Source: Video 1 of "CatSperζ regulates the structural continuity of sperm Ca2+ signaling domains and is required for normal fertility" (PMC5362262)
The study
The authors study CatSper, the calcium channel complex of the sperm tail, and the gene CatSperz (Tex40), whose product associates with it. They compare sperm from mice lacking CatSperz with sperm from heterozygous controls.

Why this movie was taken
It is part of the analysis of sperm motility before and after capacitation (incubation in a medium that prepares sperm for fertilization). Epididymal mouse sperm swim freely at 37°C in HEPES-HTF medium; there is no fluorescent marker. Four panels: top row (A) CatSperz+/-, bottom row (B) CatSperz-/-; left column uncapacitated (labelled 10 min), right column capacitated for 90 min. Sperm dispersed for 10 min before being recorded within the next 5 min. Coloured dots mark tracked heads and coloured lines their paths; the colours appear only to distinguish individual cells. Each clip covers 1 s of real time, played at 20 fps (1/5 speed). The file has many repeated frames, so panels may pause, loop or play in turn; this is unsure. No scale bar or clock is visible.

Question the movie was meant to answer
What paths do free-swimming sperm of each genotype take, without and with capacitation?

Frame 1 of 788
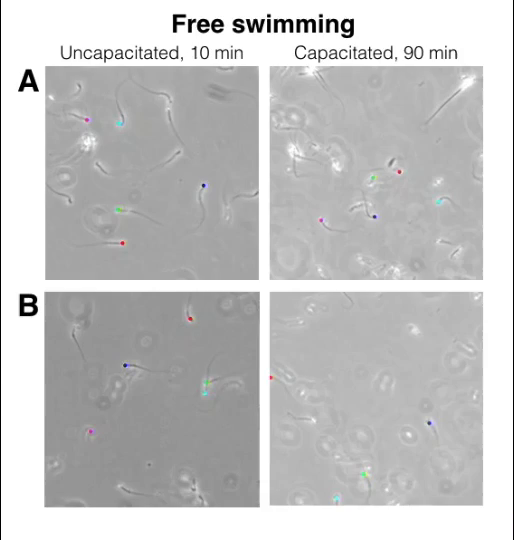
Each sperm is a self-propelled cell: a hook-shaped head carries the DNA, and dynein motors slide microtubules along the flagellum to send bends toward the tip. CatSper lets calcium into the principal piece, the long part of the tail behind the mitochondria-rich midpiece. In other work on mouse sperm, capacitation raises internal pH and opens CatSper further, and the calcium that enters shifts the tail from a shallow, nearly symmetric beat to hyperactivation, with deep, asymmetric bends. A symmetric beat tends to drive a cell forward along a fairly straight path, whereas hyperactivated sperm often turn and change direction. The comparison therefore asks whether sperm without CatSperz, a CatSper-associated protein, still make this shift and how their paths change.

At this starting moment the tracked heads have no paths behind them, so speed and direction cannot yet be judged. Uncapacitated control flagella are caught in mostly gentle curves, one nearly straight and another S-shaped, which fits low-amplitude beating. One tracked capacitated control tail arches more sharply near the head, but a single phase of the beat cannot establish hyperactivation. The CatSperz-/- tails that can be followed show no clear difference yet. Many cells lie out of focus, so a short-looking tail may simply be tilted in depth.

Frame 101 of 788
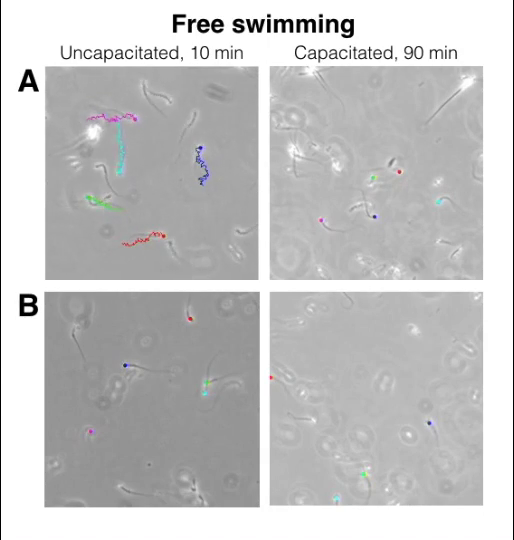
The uncapacitated CatSperz+/- sperm are swimming progressively: flagellar bends push each cell head-first, and all five tracked cells gain ground. They head in different directions, which rules out a shared fluid current and shows that each tail drives its own cell. Each head draws a fine zigzag around a much smoother overall course, because inertia is negligible at this scale and every side-to-side tail bend must be balanced by the head swinging the other way. Opposite bends probably come close to cancelling, so four paths stay fairly straight. The fifth cell follows a bowed course with wider swings, perhaps because its beat is less symmetric or its body is rolling. Steady progress with modest tail curvature fits the low-amplitude beat expected before capacitation.

The capacitated controls and both CatSperz-/- samples show no change even in tail shape, so those clips are probably paused, and their stillness says nothing about motility.

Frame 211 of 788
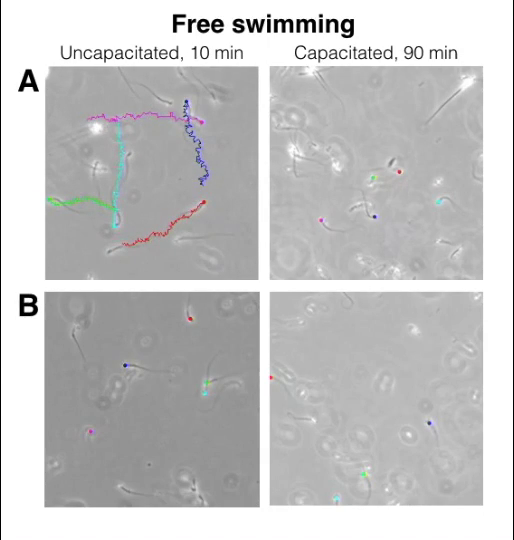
The uncapacitated CatSperz+/- sperm keep swimming progressively: all five add new ground in their own directions, ending about 1.2 to 2 visible sperm lengths from their starts. At 1 s per clip, that is more than one body length per second, though faint tail tips make the visible length a minimum. The cell whose path was bowed now runs nearly straight, so its early curve was a brief deviation rather than a sustained turn. Two others bend gently, but none circles or doubles back; averaged over several beats, each heading wanders by only about 15 to 35°. Small left-right imbalances in the beat probably average out. In other work, many mouse sperm roll about their long axis in step with the beat, which lets even an asymmetric beat drive a straight average path (PMC4354980); rolling is not resolved here. The fine head zigzag persists, as continued flagellar beating requires. Two sperm pass close together without lasting deflection; the square jogs in one path there are probably tracking errors.

Heads and tails then stop together, so this clip has probably ended and is being held. The other three samples remain paused, so genotype and capacitation still cannot be compared.

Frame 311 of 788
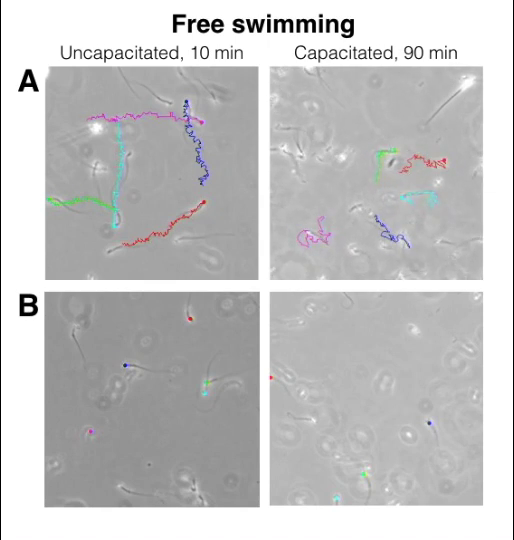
The capacitated CatSperz+/- sperm are now swimming, and several spend much of their movement turning instead of advancing. One cell doubles back along a looping path; another swims straight, hesitates, and then turns almost at a right angle. A third swings its head in place before running off sideways, so a single cell can switch between turning and progressing. The other two gain ground along bent or looped courses. Head swings look broader and less regular than before capacitation, as expected if deep, one-sided tail bends no longer cancel from beat to beat.

This pattern fits hyperactivation, probably driven by calcium entering through CatSper, though calcium is not measured here. About two-thirds of the way through a 1 s clip, these cells have on average covered only about three-fifths of the net distance that uncapacitated controls had covered after the same time, although the two that advance best match the slowest uncapacitated cell. Brief sticking to the glass or swimming out of the focal plane could also shorten some paths. Both CatSperz-/- samples remain paused, so the genotypes still cannot be compared.

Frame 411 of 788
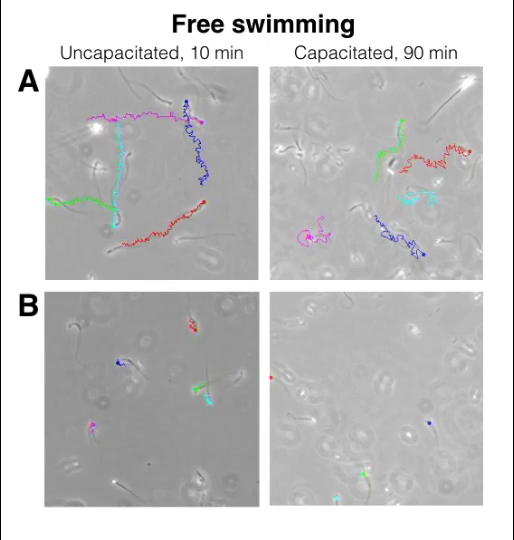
The capacitated CatSperz+/- sperm finish with mixed behaviour: three keep gaining ground along bent paths, while two go almost nowhere. One of the three turns a second time, back toward its original heading, so its turns partly cancel; another veers sharply sideways, then resumes its course. The cell that had run sideways swings its head in place again. The looping cell ends inside its own loop, its head almost fixed for about the last third of a second. Switching between turning and progressing fits a hyperactivated beat whose asymmetry varies, probably through changing flagellar calcium or body rolling. Adhesion is a real alternative for the fixed head: in other work, loosely attached mouse sperm pivot about the head, and a spontaneous roll alone can redirect a swimming cell (PMC4354980). The three advancing cells roughly match the shortest uncapacitated track, but the group averages only about half the uncapacitated net distance.

That clip then holds still, and the uncapacitated CatSperz-/- sperm begin to swim. All five tracked heads shift and their visible tails change shape, so losing CatSperz does not abolish beating. Their paths are too short to judge speed or straightness. The capacitated CatSperz-/- sample remains paused.

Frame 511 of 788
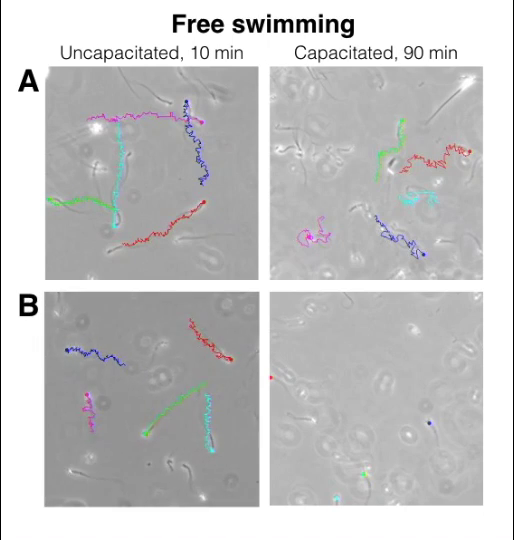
The uncapacitated CatSperz-/- sperm swim progressively, so their tails can propel them along fairly straight courses without CatSperz. All five tracked cells gain ground at a fairly steady pace in different directions, and none circles or doubles back. Their heads draw the same kind of fine zigzag as the uncapacitated controls, the expected recoil from low-amplitude, near-symmetric bends. One head barely swings off its line, while the slowest cell makes a sideways excursion and then resumes its heading, perhaps through a brief uneven beat or body roll.

At the same elapsed time, about 0.8 s, four of the five have covered net distances within the control range, and the slowest falls below it, so the gap is modest. This fits other work: fresh mouse sperm lacking CatSper1 start with motility and head speed close to wild type (PMC10879342), because the basic beat runs on ATP-driven dynein, whereas CatSper calcium matters most for hyperactivation. The decisive capacitated CatSperz-/- sample remains paused.

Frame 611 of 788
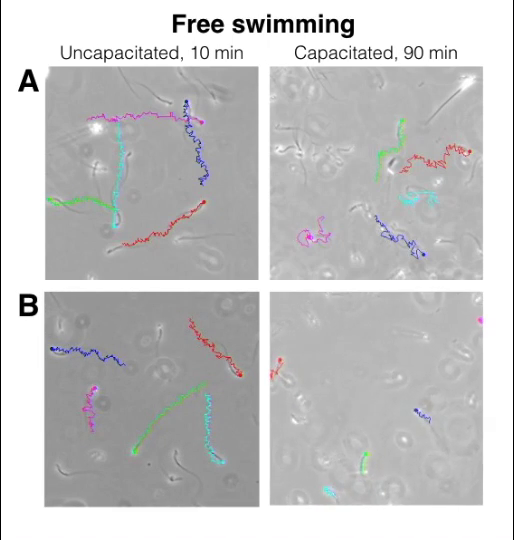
The uncapacitated CatSperz-/- sperm finish their clip still progressing. Four cells keep their general headings, while one bends sharply to the side near the end, probably through a brief asymmetric beat or a body roll. Four of the five end within the net-distance range of the uncapacitated controls, and the slowest falls clearly short. With five cells per group, this hints at modestly slower swimming rather than proving it.

The capacitated CatSperz-/- sperm now begin to swim, so their tails still generate thrust after 90 min. The four cells tracked from the start move off within roughly a right angle of one another, unlike the widely scattered headings in the other samples, and a fifth is just entering the field. One runs almost straight and another advances with a small, regular zigzag, much like uncapacitated cells; the other two show more lateral head movement over short paths. None loops or doubles back, but the capacitated control turns developed over longer tracks, so it is too early to say that hyperactivation is missing.

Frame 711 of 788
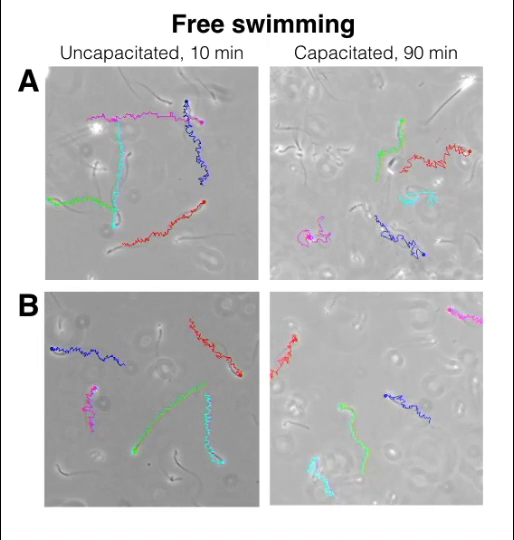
The capacitated CatSperz-/- sperm keep swimming progressively: all five tracked cells end well displaced, and none loops or reverses course. Averaged over several beats, no heading has wandered by more than about 60°, close to the uncapacitated mutants. Within two-thirds of their own clip, one capacitated control had already doubled back and another had turned almost at a right angle, so this difference now carries more weight. Probably each mutant bend is still largely balanced by the opposite one, as expected if weakened CatSper signalling brings too little calcium into the tail to sustain a deep, one-sided beat.

The response is not uniform. The cell that began almost straight now weaves in broad, alternating bends with little head zigzag, perhaps through slow shifts in beat asymmetry. Two others swing their heads widely at times, one jogging sideways before turning back, so partial beat changes remain possible; another slows, then moves forward again. Net distances overlap those of the more progressive capacitated controls, so the contrast lies in turning more than in ground covered.

Out-of-focus sperm in this sample drift slowly together while debris on the glass stays put, so the fluid is probably flowing. The tracked cells mostly move across or against that drift, so their own tails drive them, but flow may help to align their headings.

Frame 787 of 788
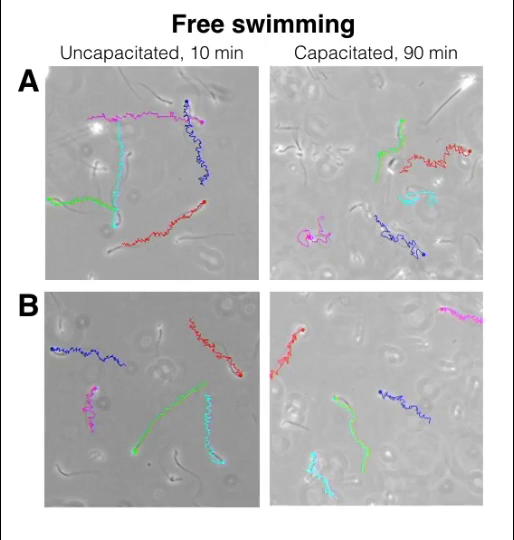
The capacitated CatSperz-/- sperm gain a little more ground and then stop together, so their clip has probably ended. All five tracked cells finish displaced, and none loops or reverses, whereas capacitated controls included a looping cell and another held nearly in place. The weaving cell turns back from its last sideways bend; one cell that had swung its head widely finishes on a smoother line, while another swings to the end but holds its heading. None of these developed into sustained turning.

Three of five control sperm therefore turn strongly after capacitation, while mutants keep advancing; the other two controls change heading no more than the mutants, and none of the four mutants tracked from the start goes far beyond the more progressive capacitated controls. Weaker CatSper calcium entry probably leaves the tail short of a full hyperactivated beat. Residual channel function may explain the wider swings: in other work, Efcab9-null sperm, whose channels lack CATSPERζ as well (PMC9205950), keep about half the CatSper current (PMC10879342). Altered tail bending or rolling could also contribute. The slow flow in this sample is a further caution, because sperm of other mammals near a surface turn upstream (PMC4031982), which could steady their headings; tracks of a few cells over one second cannot separate these causes.

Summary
Dynein-driven bends travel down each sperm tail and push the cell head-first, while CatSper calcium entry, known from other work, makes the beat deeper and more asymmetric after capacitation. The four 1 s clips play in turn. Uncapacitated CatSperz+/- sperm swim progressively from about frame 31 to 181, covering 1.2 to 2 visible sperm lengths. Their heads draw fine zigzags around fairly straight courses, as expected when opposite bends nearly cancel or rolling averages them out. Capacitated CatSperz+/- sperm move between about frames 213 and 361. One loops, another alternates between swinging in place and running, and three advance along bent paths, which fits variable hyperactivation. Uncapacitated CatSperz-/- sperm move from about frame 393 to 543, still progressive, so the basic beat works without CatSperz. Capacitated CatSperz-/- sperm move from about frame 575 to 725, weaving or zigzagging but still advancing. Probably too little CatSper calcium enters to sustain strong asymmetry; the movie measures no calcium.

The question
Uncapacitated sperm of both genotypes follow mostly straight or gently curved progressive paths (frames 211 and 611), the mutants' being somewhat shorter on average. After capacitation, CatSperz+/- paths become more compact, looped or sharply bent, with about half the net distance of uncapacitated controls, though three of five cells still gain clear ground (frame 411). Capacitated CatSperz-/- paths remain progressive, with no loops (frame 787): averaged over several beats, their headings wander by about 20 to 60°, much as in uncapacitated mutants. The movie clearly shows the paths of these tracked cells, but only partly establishes the genotype difference. There are about five cells per condition, one mutant enters late, each clip lasts 1 s, two of the five capacitated controls turn no more than the mutants, and the tracked cells may not be representative. Fluid also drifts slowly in the capacitated mutant sample only. The movie does not show calcium entry or resolve tail bending well enough to prove a cause.

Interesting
1. Capacitated controls differ from cell to cell, and one alternates between swinging in place and running (frames 311–411). Hyperactivation may be intermittent, perhaps following flagellar calcium. The behaviour is clear but the cause is uncertain: the looping cell's head ends almost fixed, and transient attachment or rolling alone can redirect mouse sperm (PMC4354980). Test: long tracks with simultaneous calcium imaging, away from surfaces.

2. Uncapacitated mutants travel on average about a fifth less far than controls, assuming equal magnification (frames 211 and 611). CatSperz might support basal swimming too, or sample quality may differ. Confidence is low because ranges overlap and the slowest mutant contributes heavily; fresh CatSper1-null sperm start near wild type in other work (PMC10879342). Test: blinded tracking of hundreds of sperm from several mice, with ATP and viability measured.

3. All five capacitated mutants head within about 100° of one another, while out-of-focus cells drift together across or against their courses (frames 611–787); the drift amounts to about a third of their mean net distance. The drift is clear, but whether it aligns these cells is speculative: human and bull sperm turn upstream near surfaces (PMC4031982), yet five headings could cluster by chance. Test: repeat in a sealed, still chamber and under controlled flow, comparing genotypes.

